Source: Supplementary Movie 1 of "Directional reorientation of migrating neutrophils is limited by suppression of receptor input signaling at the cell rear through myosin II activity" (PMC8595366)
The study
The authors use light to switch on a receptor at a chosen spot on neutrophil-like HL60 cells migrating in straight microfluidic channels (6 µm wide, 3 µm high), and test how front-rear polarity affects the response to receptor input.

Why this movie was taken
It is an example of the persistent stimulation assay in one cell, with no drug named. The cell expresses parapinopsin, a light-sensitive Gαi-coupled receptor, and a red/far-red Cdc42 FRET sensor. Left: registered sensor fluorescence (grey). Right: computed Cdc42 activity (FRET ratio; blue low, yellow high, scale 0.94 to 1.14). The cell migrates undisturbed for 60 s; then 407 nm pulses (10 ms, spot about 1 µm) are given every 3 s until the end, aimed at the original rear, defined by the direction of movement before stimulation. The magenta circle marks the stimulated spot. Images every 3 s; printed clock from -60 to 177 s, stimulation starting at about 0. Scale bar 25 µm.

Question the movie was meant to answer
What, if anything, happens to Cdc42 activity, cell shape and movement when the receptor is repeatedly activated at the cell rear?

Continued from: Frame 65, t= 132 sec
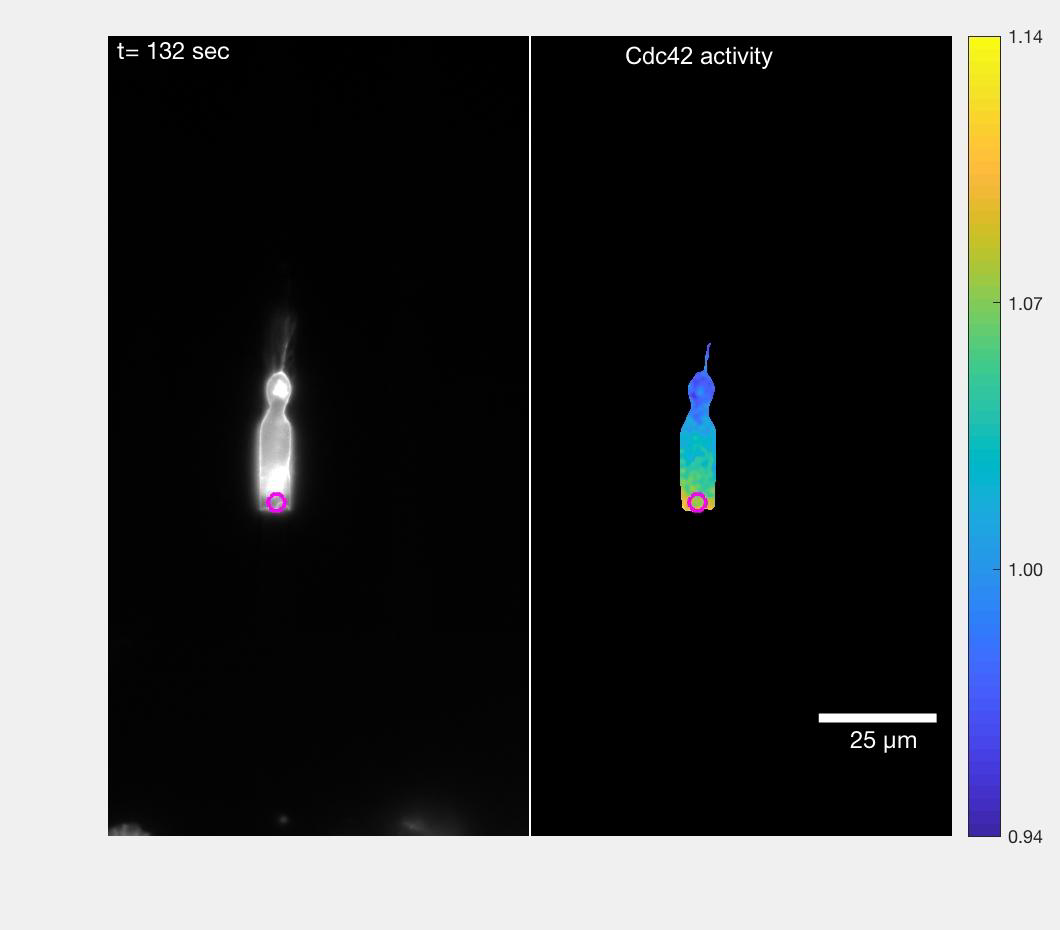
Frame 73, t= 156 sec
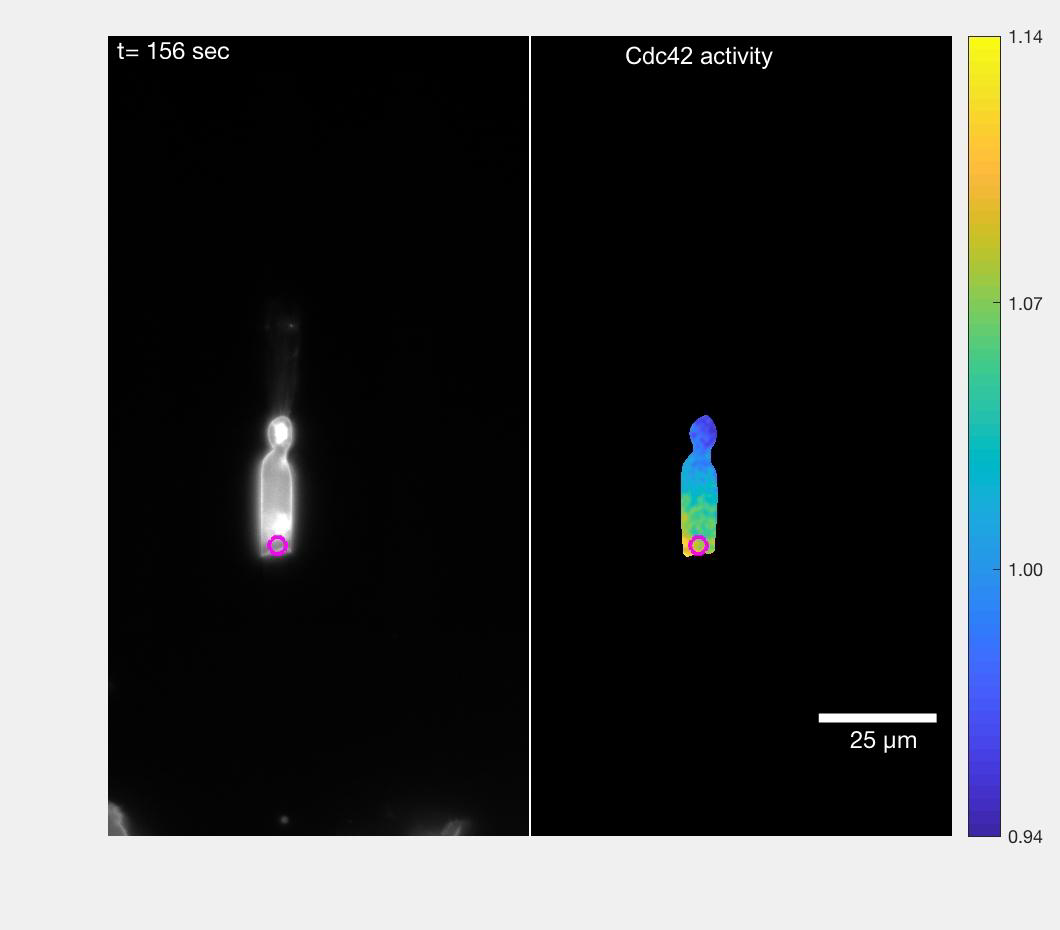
The reversed cell keeps crawling with protrusion and rear retraction closely matched, and its tail no longer lags. The front advances about 9.5 µm in 24 s (0.39 µm/s), and the back of the knob now keeps pace with only a slightly smaller shift, so body and knob together stay near 30 µm and the knob stops lengthening.

The trailing strands grow longer as the cell leaves, fading while small bright points at their far end stay put. They are probably membrane tethers or retraction fibres still anchored to the channel and drawn out thinner, offering too little resistance to stretch the rear further. The strand's loss from the ratio map reflects its dimness and does not prove that it snapped.

Cdc42 remains near 0.97 in the knob and about 1.10 at the leading edge. Behind that edge, high activity spreads along one flank at 144-147 s, then at 150 s fills most of the front 10 µm across the cell's full width. By 153 s it has collapsed to the edge, and it partly returns by 156 s. The knob rises and falls slightly in the same frames, so a small part may be measurement-wide, but the change at the front is much larger. Speed and direction barely change, so this burst looks like a brief excitation of the front within stable polarity rather than a new protrusion.

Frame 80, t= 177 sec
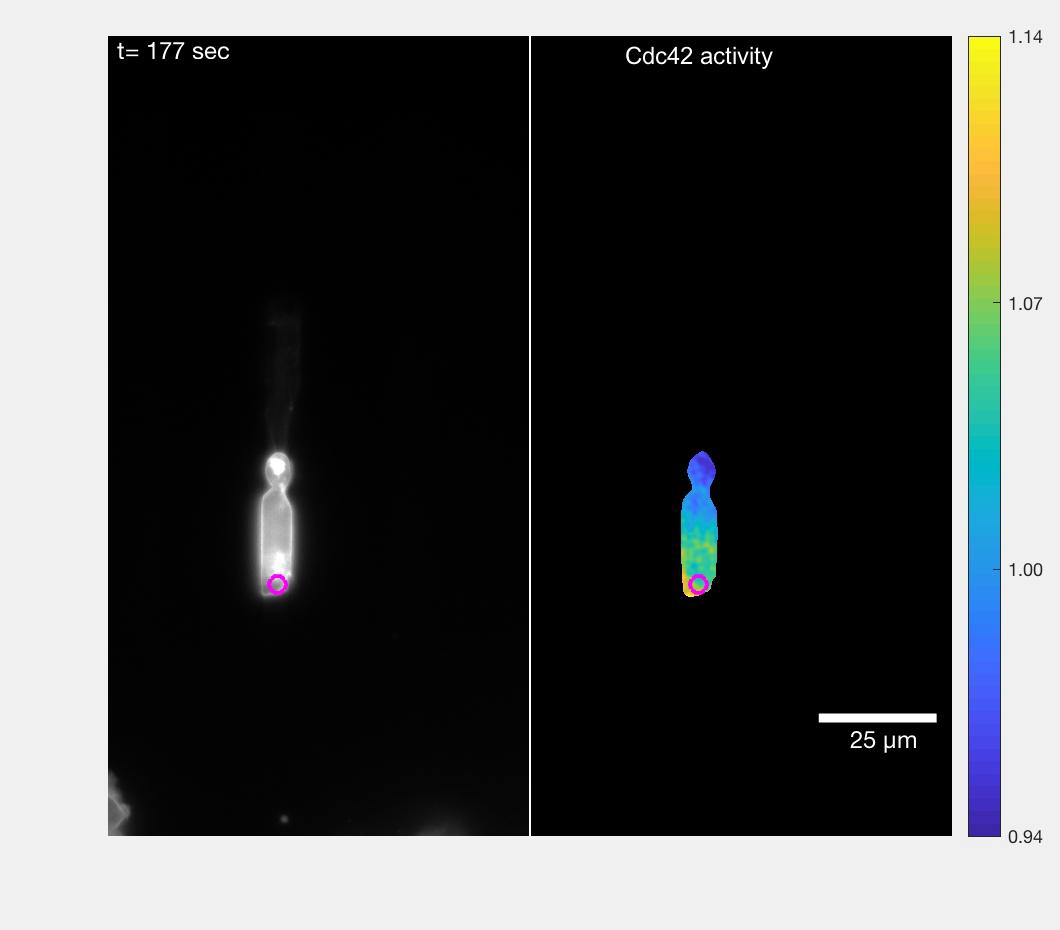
The cell is still migrating steadily under its reversed polarity as the movie ends, though its leading edge has become lopsided. The front advances about 8.5 µm in 21 s (0.41 µm/s), and the neck and knob follow at nearly the same rate, keeping the length near 30 µm. The knob remains at about 0.96-0.97.

The highest Cdc42 activity, about 1.10, concentrates at one front corner, which from about 168 s leads the opposite corner by 2-3 µm; that trailing corner is near 1.06. The more active side of the front is thus the side that protrudes farther. The ratio inside the stimulated spot fluctuates, about 1.06 at 171 and 177 s but 1.09 at 174 s, each time below the active corner. The fine pattern may therefore owe more to feedback within the front than to the spot, but this is weak evidence: 407 nm pulses can slightly bleach this sensor locally [PMC8595684], and the thin edge is dim.

The trailing strands fade into a broad, faint trail along the channel and its walls, suggesting membrane left attached there.

Overall, repeated rear stimulation was followed, after a delay, by loss of the original polarity and a reversal lasting about two minutes. Whether it needs continued light remains untested in this cell.

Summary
This confined neutrophil-like cell keeps Cdc42 activity high at its protruding front and low at its retracting rear. In neutrophils generally, front signals drive actin assembly, while RhoA and myosin II contract the rear; neither is imaged here. From -60 to 0 s the cell migrated with ratios of about 1.10-1.13 in front and 0.98 behind, with spontaneous changes in speed and in Cdc42 spread. Pulses at the rear had little visible effect until about 15 s, when retraction stopped. Cdc42 activity there reached about 1.10 by 24 s and the rear protruded, so two active ends stretched the cell to about 35 µm by 36-39 s. Between 33 and 51 s the old front lost activity and was then drawn in to the waist, which became the neck of a new tail. From about 60 s the cell migrated steadily the other way at roughly 0.4 µm/s. By 105-132 s its old front had become a necked, low-Cdc42 knob trailing strands, and this polarity held to 177 s.

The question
Repeated receptor activation at the rear was followed by increased Cdc42 there, a switch from retraction to protrusion, and full reversal of movement. For this cell the sequence is clear: the rear is low at 0 s, the two ends compete at 24-33 s, the old front collapses by 54 s, and reversed migration is established at 78 s and lasts to 177 s. In another cell of the study pulsed at its middle, Cdc42 rises there from the first pulses, so the roughly 15 s delay suggests that the established rear resists input. Causation is only partly shown: the timing, and activity highest at the spot, support it, but one cell without a light-only control cannot exclude spontaneous reversal. Nor is the outcome universal: after 12 pulses at the rear, the study's example cells range from no response to reversal.

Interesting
First, the old front's Cdc42 fell by 39 s, before most of its retraction, without local light and as the cell was longest. In HL60 cells with split fronts, stretching correlates with falling front Cdc42 [PMC10150694], so tension is plausible here; limiting components remain an alternative. The order is fairly certain, the mechanism is not. Imaging tension and Rac or RhoA activity, and perturbing each, would help.

Second, a sensor-rich internal mass lay near the original rear at 0 s and sits just behind the new front at 78-177 s. Signalling polarity may therefore reverse without reordering the cell interior. I am moderately sure of the position, but not of its identity. Nuclear, Golgi and centrosome markers would test this.

Third, the new front has dynamics of its own: a burst of Cdc42 filled its first 10 µm at 150 s and was gone by 153 s, and from about 168 s one corner was more active and led. Front feedback may set this pattern, but confidence is low: some flicker is shared by the whole cell, and the 407 nm pulses can slightly bleach the sensor at the spot [PMC8595684]. Moving the spot across the front, or stopping the light after reversal, would help; one transiently stimulated companion cell kept its reversed direction after its pulses ended.

